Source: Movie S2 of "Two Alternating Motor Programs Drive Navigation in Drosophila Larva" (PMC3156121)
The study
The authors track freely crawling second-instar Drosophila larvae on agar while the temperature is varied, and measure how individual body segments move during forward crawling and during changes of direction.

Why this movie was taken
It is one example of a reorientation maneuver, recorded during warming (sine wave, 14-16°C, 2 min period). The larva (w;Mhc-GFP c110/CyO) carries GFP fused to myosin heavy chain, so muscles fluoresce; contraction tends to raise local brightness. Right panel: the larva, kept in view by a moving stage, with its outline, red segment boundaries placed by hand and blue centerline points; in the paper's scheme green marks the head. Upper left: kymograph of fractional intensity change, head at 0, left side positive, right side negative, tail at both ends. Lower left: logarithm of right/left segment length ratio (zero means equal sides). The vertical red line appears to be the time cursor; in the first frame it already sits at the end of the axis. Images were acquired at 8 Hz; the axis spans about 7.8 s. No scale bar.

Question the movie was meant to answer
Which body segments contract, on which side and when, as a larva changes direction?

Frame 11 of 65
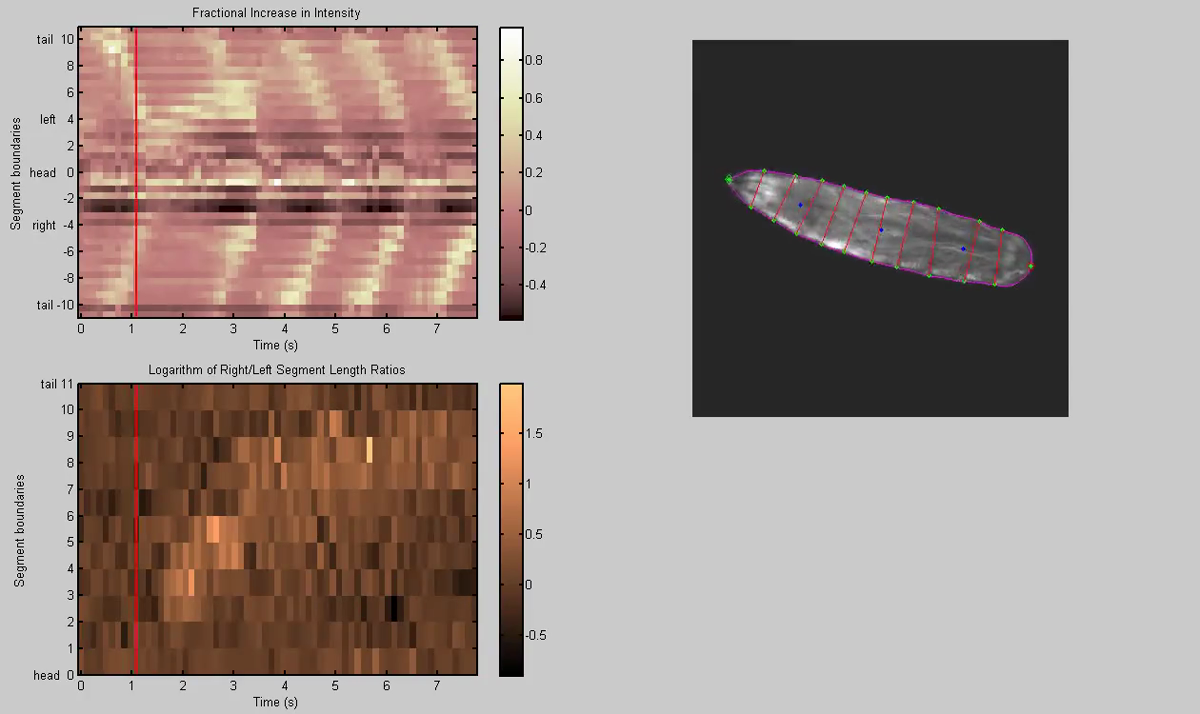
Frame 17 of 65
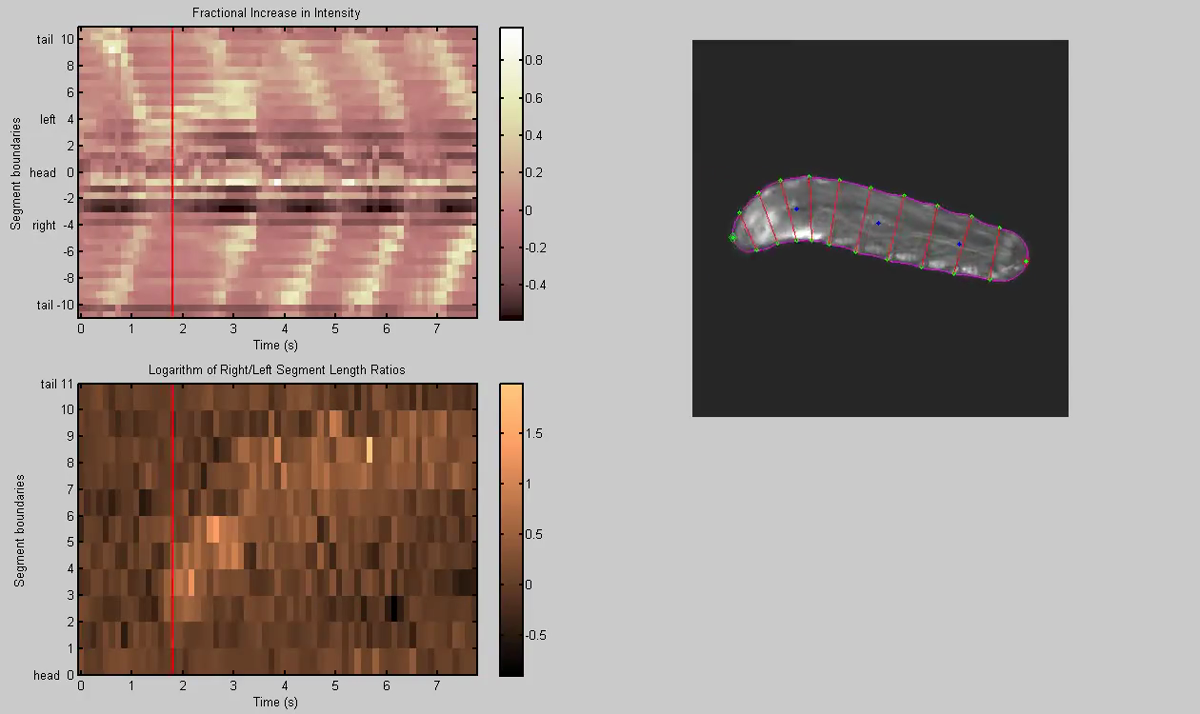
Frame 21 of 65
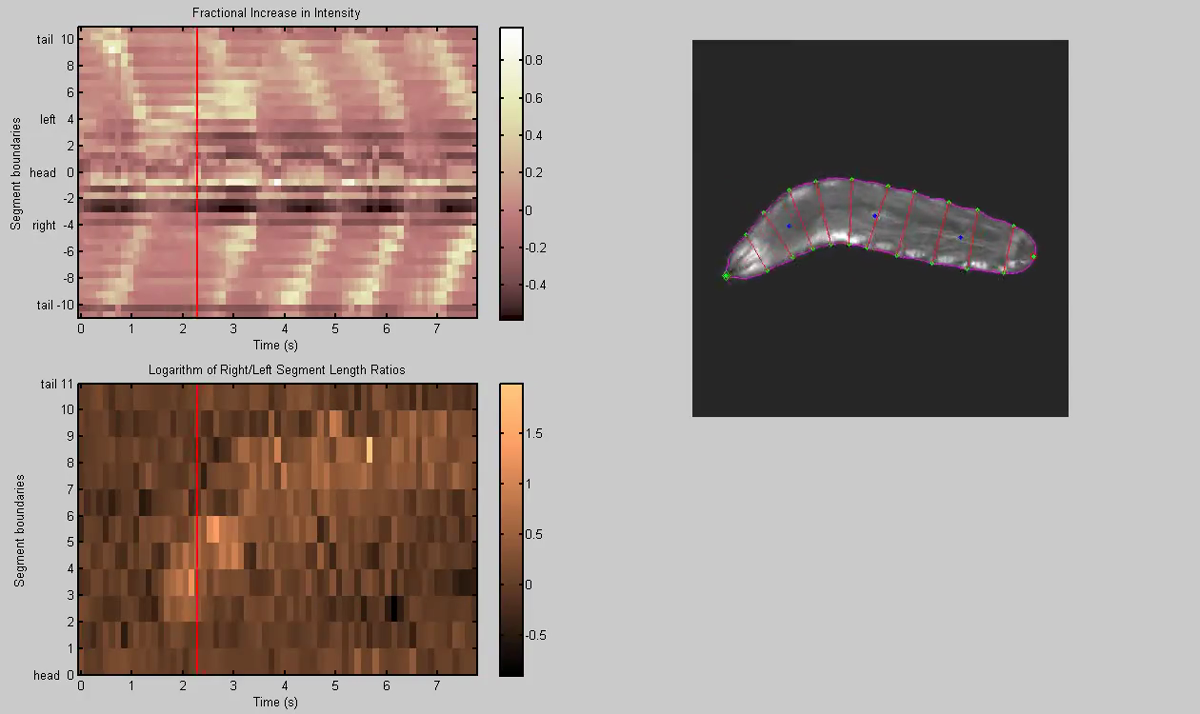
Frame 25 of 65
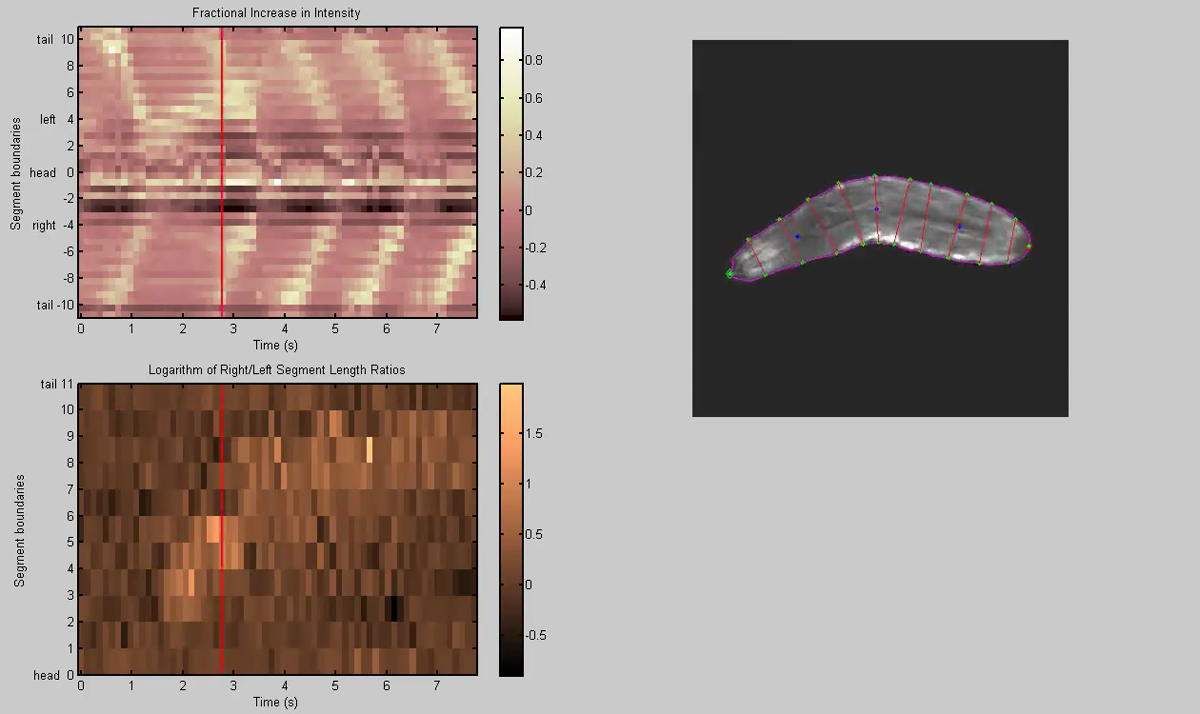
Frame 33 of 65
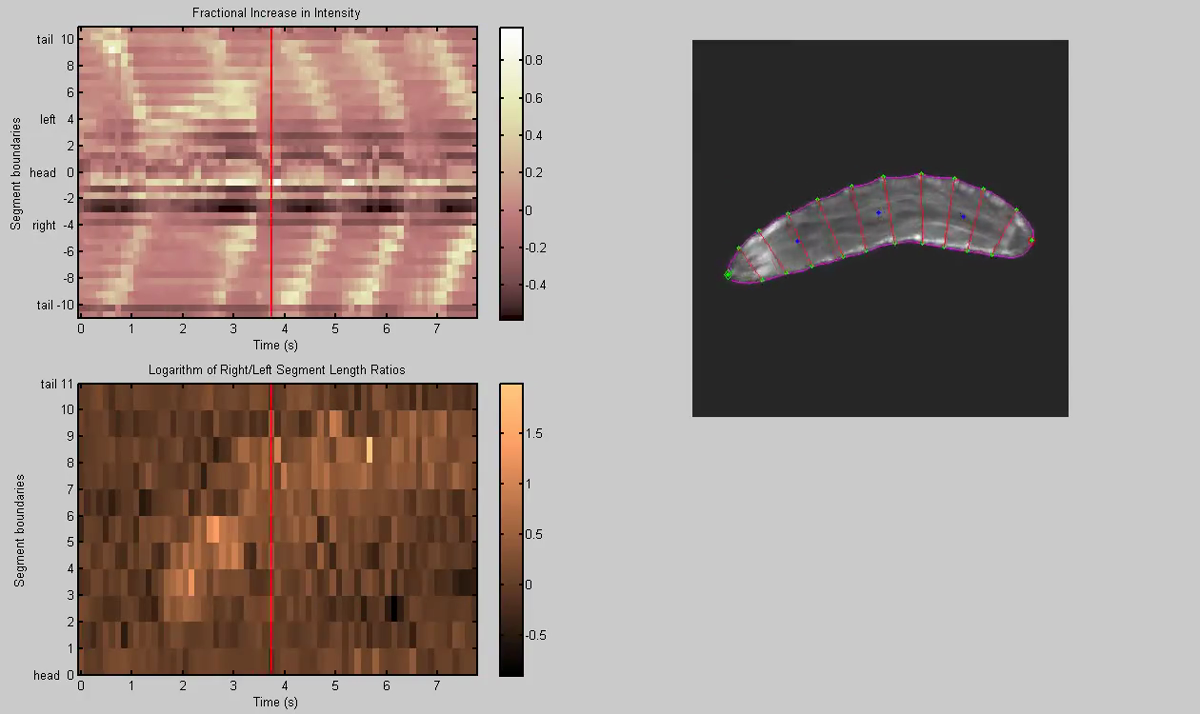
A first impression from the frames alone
The forward wave is followed, on one side only, by a slow head-to-tail spread of contraction before any new stride begins. Frames: in the left half of the kymograph the pre-turn wave runs from tail to about boundary 4 in under 1 s. Bright signal then spreads back tailward, from about 3-4 near 1.4-1.8 s to 4-7 by about 2.8-3.3 s, forming a V that the right side lacks. The length ratio moves the same way, from boundaries 2-4 to 4-6. Much of this shift happens between about 1.8 and 2.4 s, before the tail restarts, so it cannot simply be rear segments being pulled along the head's path. By eye it is several times slower per segment than the forward wave. Known: backward crawling uses head-to-tail waves, and turns use one-sided anterior contraction. Inference: a turn may be a slow, one-sided, truncated backward wave started where the forward wave ends. Passive migration of a fold as the head extends is the main alternative.

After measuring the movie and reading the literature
Turning larva's bend slides tailward between strides
In five recorded head swings of fly larvae, the centre of the body bend began to shift slowly towards the tail before the tail started its next crawling stride, but the movies cannot show whether muscle or body mechanics moves it.

A larva that changes direction stops, bends its front end to one side, then crawls off along the new line. The first reader saw contraction on the inside of the bend spread slowly tailward before a new stride. The cause cannot be tested here: no movie records nerve or muscle activity, and myosin-GFP brightens with any shortening.

The shift itself is real. In five of five sweeps (S2, S3, S4, two in S5) the bend centre moves tailward before the tail rows brighten again, with the caveat that no tail restart was detected in the first S5 sweep. In the four sweeps measured it travels at 1.0-1.9 segments per second, against 5.4-9.5 for forward waves. Straight crawling in S1 shows nothing similar by eye.

The stronger wording needs cutting back. In the main movie only about a quarter of the bend's travel in frames 16-30 precedes tail restart; the rest goes with the next forward wave, so the kymograph's V is two events joined. The paper gives T3-A3 as the zone used for head sweeps. Shortening passes that zone clearly before tail restart in three of five sweeps, all in S4 and S5, and not in the small sweeps of S2 and S3. Nor is the order always clean: S2 brightness rises out of order, and T3-A3 shorten almost together in S4 and both S5 sweeps. 'One side only' fails in front in S4 and the second S5 sweep, where outer rows also brighten.

What moves the bend? The front three segments lengthen in four of four sweeps, as if the bend were handed on while the front stretches. Inner shortening exceeds outer lengthening in three of four, which suggests compression beyond bending, but S2 looks like pure bending. The midline of segments 3-7 does not shorten overall, and bend angle is held in only two of four. I put handover with some active contraction at 45%, wholly passive handover at 40%, and a one-sided backward wave at 10-15%.

The source paper plots this progression in Figs 5-8 and credits peristaltic waves. In large sweeps it places the restart near the bend, which may cover all three cases that pass A3. What it leaves unsaid is the start of the shift before tail restart and its slowness. Isolated nervous systems often join head-sweep activity to backward waves, so the proposed link is known in kind. Segment-by-segment calcium recording during turns would decide it.

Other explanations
1. Wholly passive handover (front re-extension, pressure, elasticity). For: front lengthens in 4 of 4; S2 balance is that of pure bending; midline of segments 3-7 does not shorten overall. Against: inner compression beyond bending in 3 of 4. About 40%.

2. The paper's account: peristalsis carries segments round the bend. For: about three quarters of the S2 travel in frames 16-30 is with the new wave; for large sweeps the authors place restart near the bend at A3, so all three cases that pass A3 before tail restart (S4, S5 twice) may fall partly within their wave. Against as a full account: in S2 and S3, where they mark restart at the tail, the bend has already moved within T3-A3; in S4 inner rows 3-6 rise by 5.38 s. Sufficient alone about 15%.

3. One-sided truncated backward wave (first reader). For: rows 6-7 follow the sweep zone in order in S4 and both S5 sweeps; isolated nervous systems link head sweeps with backward waves. Against: rows 2-5 rise almost together in 3 of 5 sweeps by length; S2 brightness is out of order; in the two small sweeps nothing clearly passes A3 before restart; outer anterior rows contract too in S4 and S5 second. 10-15%, within the best explanation.

4. Display or annotation artefact. Against: two measures show the shift in all five sweeps, and it changes side with the turn. Under 5%, though folding may inflate brightness, and brightness order is the weaker measure.

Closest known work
Nearest: PMC3156121 (opened, source). Same data and same tailward progression. Left over: that the bend centre starts to shift before tail rows restart (5 of 5), and its slowness against forward waves.

PMC12088524 (opened in passages): isolated larval nervous system; fictive head sweeps overlap the start of about half of backward waves. Nearest for the interpretation; no body, and no one-sided spread in the passages read.

PMC4637366 (opened in passages): asymmetric activity concomitant with backward waves (19 +/- 7% of asymmetric activity). Same link, isolated nervous system.

PMC4446794 (opened in passages): turn output starts in thoracic segments; asymmetry in T2-A2 of isolated cords. No tailward spread of asymmetry in the passages read.

PMC6636753 (opened in passages): mechanical model bends without asymmetric muscle drive. Makes a passive rival plausible; does not test this timing in the passages read.

PMC6097840, PMC7605633: backward-crawling neurons, search results only, not opened.

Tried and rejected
- Reading the whole V as one backward event: rejected, later part overlaps the next forward wave.
- Claiming a clean head-to-tail order in every sweep: rejected; S2 brightness is out of order and rows 2-5 rise almost together by length in S4 and S5.
- S3 dot tracking: rejected (r = 0.32).
- Bend shift against front extension, frame by frame: uninformative.
- Tail-restart detection in S5 first sweep: threshold found none, so that window's end is set by hand.

Tests needed and not done: calcium or motor recording (not in these movies); fixed substrate frame (stage moves, no background; the posterior-fixed frame fits worse later, RMS 6-19 px); numerical left-right test in S1 (only viewed); timing of the authors' near-bend restart in S4 and S5, which I did not measure independently. Frames 1-2 show the end pose and were left out.

